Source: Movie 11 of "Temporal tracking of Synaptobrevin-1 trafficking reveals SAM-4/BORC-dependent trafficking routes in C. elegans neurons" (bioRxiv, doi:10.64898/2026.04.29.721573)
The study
The authors image fluorescent synaptic vesicle proteins in touch receptor neurons (PLM) of living, anaesthetised L4 C. elegans. They ask which routes the vesicle protein SNB-1 (synaptobrevin) takes into the axon, and which other proteins travel with it. Other movies follow SNB-1 held in the ER and released by feeding biotin.

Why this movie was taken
It is the steady-state condition, in wild-type animals, without timed release from the ER. Green is SNB-1::eGFP; magenta is mCherry::RAB-27, a Rab GTPase associated with synaptic vesicles and dense core vesicles. Overlap appears whitish. One merged panel shows the PLM major neurite (proximal part, per the matching figure). No label marks the cell-body end. The colours were imaged one after the other at 3.2 frames per second, on a spinning-disk microscope; playback is 10 frames per second. No clock is printed. Scale bar 5 µm. The genotype listed (tbIs457; tbEx585) is the same as for the biotin-release movie, so the exact SNB-1 strain is uncertain.

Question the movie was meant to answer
How do SNB-1 and RAB-27 signals move along the neurite, and do they travel together?

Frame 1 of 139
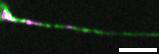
The PLM touch receptor neuron makes its synaptic vesicle proteins in the cell body and must ship them along a long, thin neurite to distant synapses. SNB-1, the vesicle SNARE synaptobrevin, is a membrane protein made in the ER and usually sorted through the Golgi. RAB-27 is a Rab GTPase that attaches to membranes from the cytosol. From other work, the kinesin-3 UNC-104/KIF1A carries most synaptic vesicle precursors outward in these neurons and dynein carries cargo back. The movie asks whether RAB-27 rides the carriers that move SNB-1, here at steady state, so new, paused and returning carriers are mixed.

The bright, widened end is probably the edge of the cell body, where the neurite emerges. SNB-1 and RAB-27 overlap strongly there, and SNB-1 spreads beyond the overlap, perhaps in ER or plasma membrane. Along roughly 20 µm of neurite, SNB-1 forms a string of puncta over a fainter continuous signal and thins out distally. RAB-27 is sparser: it is concentrated in a punctum just outside the swelling and a weaker one farther out, while several SNB-1 puncta carry little of it. The SNB-1 carriers therefore already look heterogeneous, but a single frame shows neither movement nor co-transport, and sequential imaging can separate two markers on one fast carrier.

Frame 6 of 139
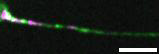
Over about 1.6 s, SNB-1 carriers in the proximal neurite mostly pause, but one may run outward. Of the two neighbouring SNB-1 puncta between the RAB-27 spots, the nearer one wavers by a few tenths of a micrometre, and then the pair blurs together. Only in the last frame does a single brighter punctum stand at the outer position, with a dimmer stretch behind. If the nearer carrier moved there, it covered roughly 1 µm in about 0.6 s, a pace compatible with kinesin-3 transport, probably by UNC-104, but a brief brightening of the outer punctum would look similar. Little RAB-27 accompanies this step, so this SNB-1 movement does not show co-transport.

The main RAB-27 punctum holds still, then edges outward by only about 0.2 µm, more like a tethered or briefly pulled carrier than a sustained run. At the neurite's exit from the swelling, RAB-27 extends about half a micrometre into a stretch previously dominated by SNB-1, possibly carriers leaving the cell body. The larger SNB-1 punctum farther out stays put.

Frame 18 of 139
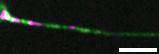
Two SNB-1 carriers run in opposite directions over about 3.75 s, while RAB-27 mostly stays held. Early on, a faint SNB-1 spot comes in from beyond the outermost puncta, moves roughly 3 µm toward the cell body at about 2 µm/s, and disappears into the large SNB-1 punctum beyond the weaker RAB-27 spot, which brightens as it arrives. Dynein is the likely motor. Later, an SNB-1 spot emerges beyond the main RAB-27 punctum's tail and steps outward by about 0.3 µm per frame interval, until it meets the paused SNB-1 punctum and forms one elongated patch with it. Its steady pace, close to 1 µm/s, fits outward transport by a kinesin, typically 0.5–1.5 µm/s [PMC4199485], better than local spreading. No distinct RAB-27 spot travels with either carrier. The main RAB-27 punctum stays within a fraction of a micrometre of its site and the weaker outer one also holds, so these membranes are probably tethered or waiting for a motor.

Near the neurite's exit, a spot carrying both markers becomes mainly SNB-1, while the inner edge of the main RAB-27 punctum gains overlap. A mixed carrier may have joined that cluster, but crowding and sequential imaging leave this unproven. The RAB-27 patch beside the swelling fluctuates without steadily advancing, weakening my earlier suggestion that it was carriers leaving the cell body.

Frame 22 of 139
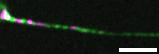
Over about 1.25 s, the main RAB-27 cluster in the proximal neurite partly comes apart, suggesting it holds several carriers rather than one. Its brightest part creeps about 0.3 µm outward, then is back near its starting site by the next frame, where it becomes a compact spot overlapping SNB-1. The fainter RAB-27 tail ends up detached, its centre roughly 0.5 µm farther out. That tail carries some SNB-1, so it may be a mixed carrier leaving, although a blurred group stretching along the neurite would look similar. The back-and-forth could reflect competing kinesin and dynein, or a tether pulling the carrier back.

Nearer the cell body, the RAB-27 patch extends about 0.3 µm outward late on, while the SNB-1 patch beyond it contracts into a spot, with little RAB-27 in it. Farther out, the elongated SNB-1 patch resolves into separate puncta as the outward-moving SNB-1 reaches the paused punctum. That punctum brightens for two frames and then fades back, while a small SNB-1 spot grows brighter just inside the weaker RAB-27 punctum, so the new arrival probably did not fuse for long and some SNB-1 may have moved on. The outermost SNB-1 punctum drifts outward by about 0.5 µm without obvious RAB-27. The weaker RAB-27 punctum stays put.

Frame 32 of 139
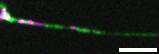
A small SNB-1 carrier probably overtakes a held RAB-27 carrier over these roughly 3 s. The SNB-1 spot just inside the weaker RAB-27 punctum creeps outward and then vanishes from that side within a second, as SNB-1 appears at the RAB-27 punctum and then just beyond it, where a bright new spot settles. That is about 1.5 µm away from the cell body in roughly 1.3 s, a kinesin-like pace, and RAB-27 stays in place throughout. SNB-1 gathering inward from the larger punctum beyond could contribute to the new spot. Nearer the cell body, another SNB-1 spot creeps outward past the RAB-27 tail at roughly 0.6 µm/s, also without distinct RAB-27.

RAB-27 and SNB-1 come together near the neurite's exit. The RAB-27 patch just outside the swelling shifts outward by roughly 0.3 µm and tightens, as the separate SNB-1 spot beyond it gives way to overlapping signal. The result is a compact mixed spot, set off from the SNB-1-rich exit. The carriers have probably clustered, but fusion or one shared carrier cannot be resolved, and so short a shift does not establish co-transport.

The main RAB-27 punctum holds its site, and its fainter tail stays beside it and reconnects. That weakens my earlier suggestion of a departing mixed carrier; a stretched, tethered group fits better.

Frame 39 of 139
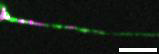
SNB-1 again provides the clearest movement, now as two outward-moving carriers. The outermost distinct SNB-1 punctum, beyond the weaker RAB-27 spot, advances about 0.8 µm away from the cell body in roughly 1 s, then slows, slips back slightly and blurs into a faint streak. This fits a brief outward run, probably by UNC-104, ending in a pause. The punctum is pale at first, so it may carry a little RAB-27, but no distinct RAB-27 spot travels with it.

Nearer the cell body, the SNB-1 carrier that has been creeping outward past the RAB-27 tail merges into the elongated SNB-1 patch. The patch loses its inner part as it gathers into a spot that moves on outward by about 0.4 µm, and a smaller SNB-1 spot ahead of it advances about 0.6 µm toward the weaker RAB-27 spot. That RAB-27 spot instead stretches toward the cell body, its centre shifting about 0.3 µm. The two markers therefore approach each other from opposite sides, which suggests separate membranes pulled by opposing motors.

The mixed spot near the exit and the main RAB-27 cluster hold, supporting stable clustering or tethering. SNB-1 at the exit dims, then brightens and extends slightly outward with little RAB-27, perhaps new cargo from the cell body or a focus change.

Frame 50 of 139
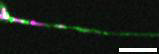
The weaker outer RAB-27 spot finally makes a clear run, toward the cell body. It holds briefly, then covers about 1.4 µm in roughly 1.6 s and stops at the SNB-1 punctum on its inner side. Dynein probably drives this return. Partway, the spot becomes compact and strongly mixed, but SNB-1 had reached that place first: the small spot that had been advancing outward brightens and waits there, and RAB-27 runs into it. The overlap is therefore an encounter between carriers coming from opposite directions. The SNB-1 may be drawn inward by a few tenths of a micrometre as RAB-27 leaves, but it then fades from view, so any shared movement is brief. The overlap at the end of the run could come from docking or crowding. My earlier picture of a tethered RAB-27 spot is better read as a long pause.

Near the exit, the mixed spot comes apart: SNB-1 gathers about 0.6 µm farther out while RAB-27 stays behind and stretches back toward the exit. This favours loosely clustered separate carriers there over a single shared one. The main RAB-27 cluster shifts outward by only about 0.2 µm, then holds.

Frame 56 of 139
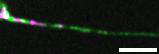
An SNB-1 carrier leaves the meeting place of the two markers and runs outward at the end of these roughly 1.9 s. SNB-1 extends from the outer side of the mixed spot, crosses the gap, and reaches the inner end of the elongated SNB-1 patch, about 1.5 µm in less than a second. A kinesin, probably UNC-104, is the likely motor. It makes the patch look as if it were reaching toward the cell body, but the gap is crossed in the outward direction. No distinct RAB-27 goes with it.

The RAB-27 carrier that had returned toward the cell body stays at the SNB-1 punctum where it stopped, and the two signals keep overlapping in every frame. The association therefore outlasts a brief crossing, which fits docking or a shared membrane. SNB-1 mostly trails off on the cell-body side of the overlap, however, and some has just departed without RAB-27, so at least part of it lies on separate carriers. Persistent overlap without movement is not co-transport.

The main RAB-27 cluster and its tail also hold. Near the exit, RAB-27 and the SNB-1 farther out remain side by side with a mixed zone between them, supporting loosely clustered, distinct carriers.

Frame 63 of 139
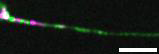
The SNB-1 carrier that left the mixed spot keeps running outward over these roughly 2.2 s. It passes through the elongated SNB-1 patch, which brightens as it crosses, emerges on the far side, and lights up the next SNB-1 site at the end. Altogether it covers about 3 µm at a mean of roughly 1.5 µm/s, at the upper end of the 0.5–1.5 µm/s reported for kinesins [PMC4199485], so kinesin-3 is the likely motor. No distinct RAB-27 spot travels with it, and the outer RAB-27 carrier stays behind. The patch can thus be crossed and is not a barrier.

Near the neurite's exit, the SNB-1 patch between the two RAB-27 clusters resolves late into two spots about 0.7 µm apart, with a little RAB-27 between them. Several carriers had probably been packed within one blur and then separated slightly, perhaps as motors tugged on them. The neighbouring RAB-27 patch tightens briefly and loosens again without advancing, and the main RAB-27 cluster stays put.

At the SNB-1 punctum where RAB-27 had returned, the mixed spot persists, while the SNB-1 trailing toward the cell body draws in by about 0.4 µm. This strengthens a lasting association, but not co-transport.

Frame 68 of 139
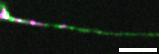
A single SNB-1 carrier probably starts back toward the cell body over these roughly 1.6 s. It separates from the inner end of the elongated SNB-1 patch and advances in small, consistent steps, ending about 0.5 µm inward, next to the mixed spot. Dynein is the likely motor, and no distinct RAB-27 travels with it. At the far end, the SNB-1 carrier that had been running outward gains nearly another micrometre and then slows, so opposite movements share this stretch of neurite.

Near the neurite's exit, the two recently separated SNB-1 spots part in opposite directions in the last frame interval. The inner one shifts about 0.4 µm toward the cell body and overlaps the RAB-27 patch, while the outer one vanishes from its place as SNB-1 rises about 0.5 µm farther out, inside the main RAB-27 cluster. RAB-27 barely moves at either site, so SNB-1 seems to join held RAB-27 membranes rather than travel with them.

In the mixed spot farther out, RAB-27 briefly reaches beyond SNB-1 and then settles on its outer side. That fits adjacent carriers better than one fully shared membrane.

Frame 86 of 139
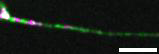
SNB-1 again moves without RAB-27 over these roughly 5.6 s. Late on, an SNB-1 carrier sweeps toward the cell body from the distal side: it appears as a streak reaching in to the large held SNB-1 punctum, brightens that punctum for one frame, and then streaks on toward the outer RAB-27 spot. That is about 3 µm in less than a second, unusually fast for one dynein-driven carrier, so a second carrier continuing the movement cannot be excluded. Beside the main RAB-27 cluster, SNB-1 drifts outward by almost 1 µm over about 3 s and then moves back by roughly 0.7 µm, overlapping the cluster's outer part as it goes. RAB-27 in the cluster holds, although its tail draws in and condenses. The mixed look there is therefore largely SNB-1 moving through held RAB-27.

Loosely grouped carriers also sort apart. Near the neurite's exit, SNB-1 leaves its brief overlap with RAB-27 and gathers about 0.5 µm farther out, while the RAB-27 patch holds its place, so their recent association was transient. The mixed spot farther out separates too: SNB-1 stays on the cell-body side, whereas RAB-27 creeps about 0.4 µm outward, dims and becomes a faint streak. The long overlap there now looks more like neighbouring or docked carriers than one shared membrane.

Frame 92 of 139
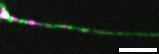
A pale spot carrying both markers makes the best outward co-transport candidate so far. Having condensed beside the main RAB-27 cluster, it holds briefly, stretches into a streak, then reappears about 1.2 µm farther out, all within roughly 1.3 s, before wavering there. This fits a shared carrier pulled by kinesin-3, probably UNC-104. A faint SNB-1 spot already lay near the destination, however, so RAB-27 may partly have joined SNB-1 waiting there. The main cluster stays behind, supporting a group of carriers that leave separately.

Near the exit, the RAB-27 patch holds for about 1 s, then abruptly moves roughly 0.4 µm toward the cell body, probably by dynein, and comes to lie alongside the exit SNB-1. The SNB-1 spot beyond it stays put, so their brief overlap was not a stable association.

The outer RAB-27 streak becomes compact and mixed as the inward-moving SNB-1 carrier reaches it. The two do not stay together: RAB-27 shifts about 0.4 µm toward the cell body, while SNB-1 settles into a separate spot just beyond it. Their mixed appearance was therefore another encounter, and the earlier dimming of RAB-27 was not a lasting loss.

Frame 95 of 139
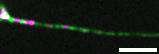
RAB-27 near the neurite's exit partly reverses its recent return over these roughly 0.9 s. The patch holds beside the exit SNB-1, then shifts about 0.25 µm away from the cell body and comes to lie between two SNB-1 patches. The exit SNB-1 stays behind, so that contact was again transient. The small reversal could reflect competing kinesin and dynein, or slack in a tether.

The SNB-1 patch beyond it edges outward by about 0.2 µm, and at the end RAB-27 overlaps its outer side as the main cluster's signal reaches inward. This looks like neighbouring carriers crowding together rather than co-transport.

The mixed spot that made the recent outward run now stays within about 0.2 µm, so its run has given way to a pause. Its SNB-1 signal weakens relative to RAB-27, which leaves the shared-carrier reading plausible but less secure. The outer RAB-27 spot also barely moves, while its overlap with SNB-1 on the cell-body side diminishes, again favouring adjacent carriers.

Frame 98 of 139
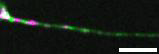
SNB-1 shifts toward a held RAB-27 membrane from the cell-body side over these roughly 0.9 s. At the outer RAB-27 spot, RAB-27 barely moves, while the SNB-1 patch just inside it advances about 0.6 µm outward and leaves a dimmer stretch behind; the SNB-1 beyond reaches slightly inward at the same time. The spot changes from mainly RAB-27 to clearly mixed. Their renewed overlap therefore comes from SNB-1 approaching, probably pulled by a kinesin, and fits neighbouring carriers that repeatedly touch better than co-transport.

The mixed spot that recently ran outward fades into a smear, then condenses about 0.4 µm nearer the cell body, suggesting a short dynein-driven reversal. SNB-1 was already present at that position and another part of the SNB-1 stays slightly farther out for a time, so the mixed content of the re-formed spot does not prove that one shared carrier moved back.

The main RAB-27 cluster stretches outward by about 0.2 µm, perhaps under kinesin pull, but nothing leaves it. RAB-27 near the exit essentially holds between its SNB-1 neighbours.

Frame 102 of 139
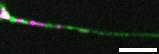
The outer RAB-27 spot makes a second return run, and SNB-1 moves the same way without keeping step. RAB-27 stretches into a streak and shifts about 0.6 µm toward the cell body within one frame interval, then slows and gathers into a compact spot about 1 µm from its start. Dynein is the likely motor. SNB-1 lags behind it at first and overlaps it about two-thirds of the way through. In the last frame much of the SNB-1 is fainter there, while a new bright SNB-1 spot stands about 1.5 µm farther inward, without RAB-27. The simplest reading is an SNB-1 carrier that catches up with the paused RAB-27 and runs past it, although brightening of SNB-1 already along that stretch could contribute. A shared returning carrier is therefore possible for only part of the run. The brighter SNB-1 beyond stays behind and a gap opens, so crowding from that side cannot explain the overlap.

The main RAB-27 cluster holds while a tail extends from its outer side. The tail's centre advances about 0.6 µm over roughly 0.9 s, then slips back slightly, as its content changes from mixed to mainly RAB-27. This may be another carrier pulled outward by kinesin, although RAB-27 from the faded mixed spot farther out could have joined it. Near the exit, the markers barely move.

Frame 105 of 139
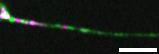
SNB-1 completes a fast return into the main RAB-27 cluster while the outer RAB-27 carrier reverses outward. The SNB-1 spot just inside the RAB-27 carrier runs about 2 µm toward the cell body in 0.9 s, probably by dynein, and merges with the cluster. The cluster's RAB-27 stays in place and becomes paler, so it gains SNB-1 by the arrival of a separate carrier. This explains why its tail looked mixed on the way.

The outer RAB-27 carrier gives back most of its recent return. Its spot moves steadily outward by about 0.8 µm over the same time, probably under kinesin-3, and stops against the inner edge of a stationary SNB-1 patch. It is mixed at first but mainly RAB-27 by the end, which weakens the shared-carrier reading further. A second SNB-1 spot, on its cell-body side, also advances outward by about 1 µm, smearing before it condenses near where the mixed spot started. Moving the same way about 1 µm apart is not co-transport.

The cluster's tail draws in and dims without detaching, so the outward pull I suggested there did not become a run. RAB-27 near the exit stays put.

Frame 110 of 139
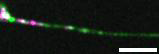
SNB-1 leaves the main RAB-27 cluster again, moving outward, over these roughly 1.6 s. The SNB-1 that had just returned there reverses and advances about 1.2 µm away from the cell body in small, steady steps, probably under kinesin-3. RAB-27 in the cluster and its fainter tail hold, so the mixed spot that forms beyond the cluster is mostly SNB-1 passing through RAB-27 that stays. It leaves the cluster compact and mainly RAB-27.

Farther out, a second SNB-1 carrier, which had been following the outer RAB-27 spot, covers about 1.5 µm in 1.3 s and catches up with it. RAB-27 itself edges outward by about 0.5 µm onto the SNB-1 beside it. The spot's mixed content is thus restored by SNB-1 from both sides, which supports repeated contact between separate membranes, though some sharing cannot be excluded. The long-held SNB-1 punctum beyond it gains a faint RAB-27 signal.

Near the neurite's exit, the RAB-27 patch holds for about 1 s, then stretches and moves roughly 0.5 µm outward, opening a gap from the exit SNB-1 and forming a compact mixed spot. Kinesin pull is likely, but SNB-1 already occupied that position, so this is an encounter rather than co-transport.

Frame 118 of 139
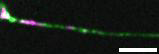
RAB-27 redistributes outward near the neurite's exit, while SNB-1 there mostly holds. For about 1.5 s the mixed patch and the main RAB-27 cluster stay separate. Within roughly 0.6 s, the patch then loses RAB-27 from its cell-body side and gains it on the outer side, a shift of about 0.5 µm that bridges the gap to the cluster. Kinesin probably pulled a RAB-27 carrier past SNB-1 that stayed in place, supporting my view of their overlap as an encounter. Inward stretching of the cluster could also fill the gap, but would not by itself explain the loss on the inner side.

Beyond the cluster, the SNB-1 that left it creeps another half micrometre outward and becomes mainly SNB-1, as the RAB-27 tail stays behind. The outer RAB-27 spot holds, but late on loses much of its SNB-1 signal, so the restored mixing was again transient. Farther out, the long-held SNB-1 punctum keeps its site, and a new SNB-1 spot appears about 1.2 µm beyond it, probably a carrier leaving outward. Farther still, a faint SNB-1 spot starts a steady outward run at nearly 1 µm/s. Neither carries obvious RAB-27.

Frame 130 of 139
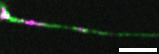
The outer RAB-27 carrier resumes an outward run, about 1.3 µm over these 3.75 s. It creeps at first and appears mixed, then covers most of the distance within roughly 0.6 s and stops against the inner edge of the long-held SNB-1 punctum. Kinesin-3 probably drives the run. Some SNB-1 shifts outward with it, but only by about 0.3 µm, and ends up trailing on the cell-body side, so a shared carrier is possible for only the start of this movement. The SNB-1 patch that had stopped it earlier lay well over 1 µm nearer the cell body, so its stops do not mark one fixed obstacle. Far out, the faint SNB-1 carrier continues its own outward run for another 2 µm or so, without RAB-27.

Near the neurite's exit, RAB-27 clears gradually from the SNB-1 patch and gathers into the compact main cluster, leaving a gap. SNB-1 stays behind and stretches back toward the exit. This supports my view that RAB-27 was pulled past SNB-1 rather than sharing its carrier.

Just beyond the cluster, SNB-1 condenses into a spot largely separate from RAB-27, then spreads outward at the end, perhaps as a departing carrier.

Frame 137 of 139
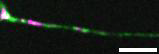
The main RAB-27 cluster stretches outward over these roughly 2.2 s without becoming a run. It starts compact with a pale mixed tail, and then its outer half gains SNB-1 overlap and its bright part lengthens by about 0.6 µm, while its inner edge shifts only about 0.3 µm. The mixed tail gives way as this happens, so kinesin may be pulling part of the group outward, or the tail's carrier may have been drawn back in. A bright SNB-1 spot inside the cluster lasts only one frame, too briefly to show a shared membrane.

Near the exit, SNB-1 gathers into a compact spot carrying a little RAB-27, and a gap opens behind it, probably as loosely grouped carriers separate.

The SNB-1 just beyond the cluster does start outward, by up to about 1 µm, but then comes back by almost as much, probably as kinesin and dynein trade control. The departure I suggested was therefore short-lived. The outer RAB-27 carrier slips about 0.2 µm back toward the cell body, so it overlaps less with the punctum that stopped it and more with SNB-1 on its inner side, which fits reversible contact.

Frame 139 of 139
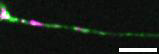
The main RAB-27 cluster creeps outward as a unit over these last 0.6 s. Its inner edge, which had lagged during the recent stretching, moves about 0.2 µm away from the cell body in the first frame interval and then nearly holds. Kinesin pull on a tethered group would fit, but the step is too short to count as a run. The compact spot near the exit stays put and becomes more evenly mixed, so it probably holds some RAB-27, although a gain without movement is not co-transport.

SNB-1 just beyond the cluster concentrates outward, its brightest part ending roughly 1 µm farther out. The spot is pale and may carry a little RAB-27, but it is too faint and too brief to count as a shared carrier. The outer RAB-27 spot remains paused between its SNB-1 neighbours.

Taken together, the movie shows long pauses broken by short runs in both directions. SNB-1 makes the longer and faster runs without distinct RAB-27, while RAB-27 meets SNB-1 often and shares its movement only briefly, so co-transport in this stretch is at most partial.

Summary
The PLM neuron sends SNB-1 made in the cell body down its neurite on membrane carriers, some of which may also carry RAB-27. From other work, UNC-104 pulls most such carriers outward and dynein brings them back [PMC4199485]. Neither motor is labelled here. Over about 43 s, the proximal neurite held many paused carriers, crossed by SNB-1 runs of about 1–6 µm in both directions. SNB-1 ran inward near 2–3 s, 26 s and 31–32 s, and outward near 4–5 s, 7–8 s, 16–20 s (almost 6 µm at about 1.6 µm/s), 32–34 s and 36–39 s. The outer RAB-27 carrier moved less: it returned toward the cell body around 12.5–14 s and 30–31.5 s, came back outward by about 34 s, and ran outward again near 38–39 s, each time about 1–1.4 µm. A mixed spot ran outward near 28 s, then slipped back by 30 s. The main RAB-27 cluster released at most single spots and ended stretched, with its inner edge about 0.5 µm farther out than at the start.

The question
The movie answers this partly. Both markers pause and move in both directions, SNB-1 faster and farther. Co-transport is at most partial and intermittent. The best candidate is the mixed outward run in frames 86–92; parts of the return in frames 98–102 and of the outward run in frames 118–130 are weaker ones. Against a shared carrier, SNB-1 makes its longer runs without a distinct RAB-27 spot (frames 7–12, 53–65, 83–87, 102–105), SNB-1 passes held RAB-27 in frames 23–28, and the strong overlap in frames 42–44 forms when carriers meet from opposite sides. Faint RAB-27 on moving SNB-1 cannot be excluded, because weak overlap appears wherever SNB-1 is bright. Sequential imaging, crowding, the file's coarse encoding of overlap and a single neurite prevent a reliable co-transport fraction.

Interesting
1. RAB-27 stays concentrated near the neurite's exit, whereas SNB-1 continues distally. This could be a retained pool, perhaps of dense core vesicle precursors. I am confident of the pattern here but not that it is general: in the study's biotin-release movie of the same markers, held RAB-27 spots also sit about 15 µm out. Photobleaching the cluster, a dense core vesicle marker and endogenously tagged RAB-27 would test it.

2. An SNB-1 punctum about 10 µm from the swelling holds its site to within about 0.2 µm from start to end, while SNB-1 carriers run into it, through it and probably out of it. It also gains a faint RAB-27 signal from about 28 s. It could be a waiting site, such as an actin-rich patch or microtubule end, where carriers exchange. My confidence is high for the site, moderate for the exchange and low for the cause. An actin or microtubule reporter and photobleaching would test it.

3. The outer RAB-27 carrier reverses, and its SNB-1 overlap rises mostly when separate SNB-1 carriers reach or pass it. Snapshots of overlap would therefore overstate co-transport. I am fairly sure of the reversals and moderately sure that these are meetings. Simultaneous two-camera imaging, with *unc-104* and dynein mutants, would test this.

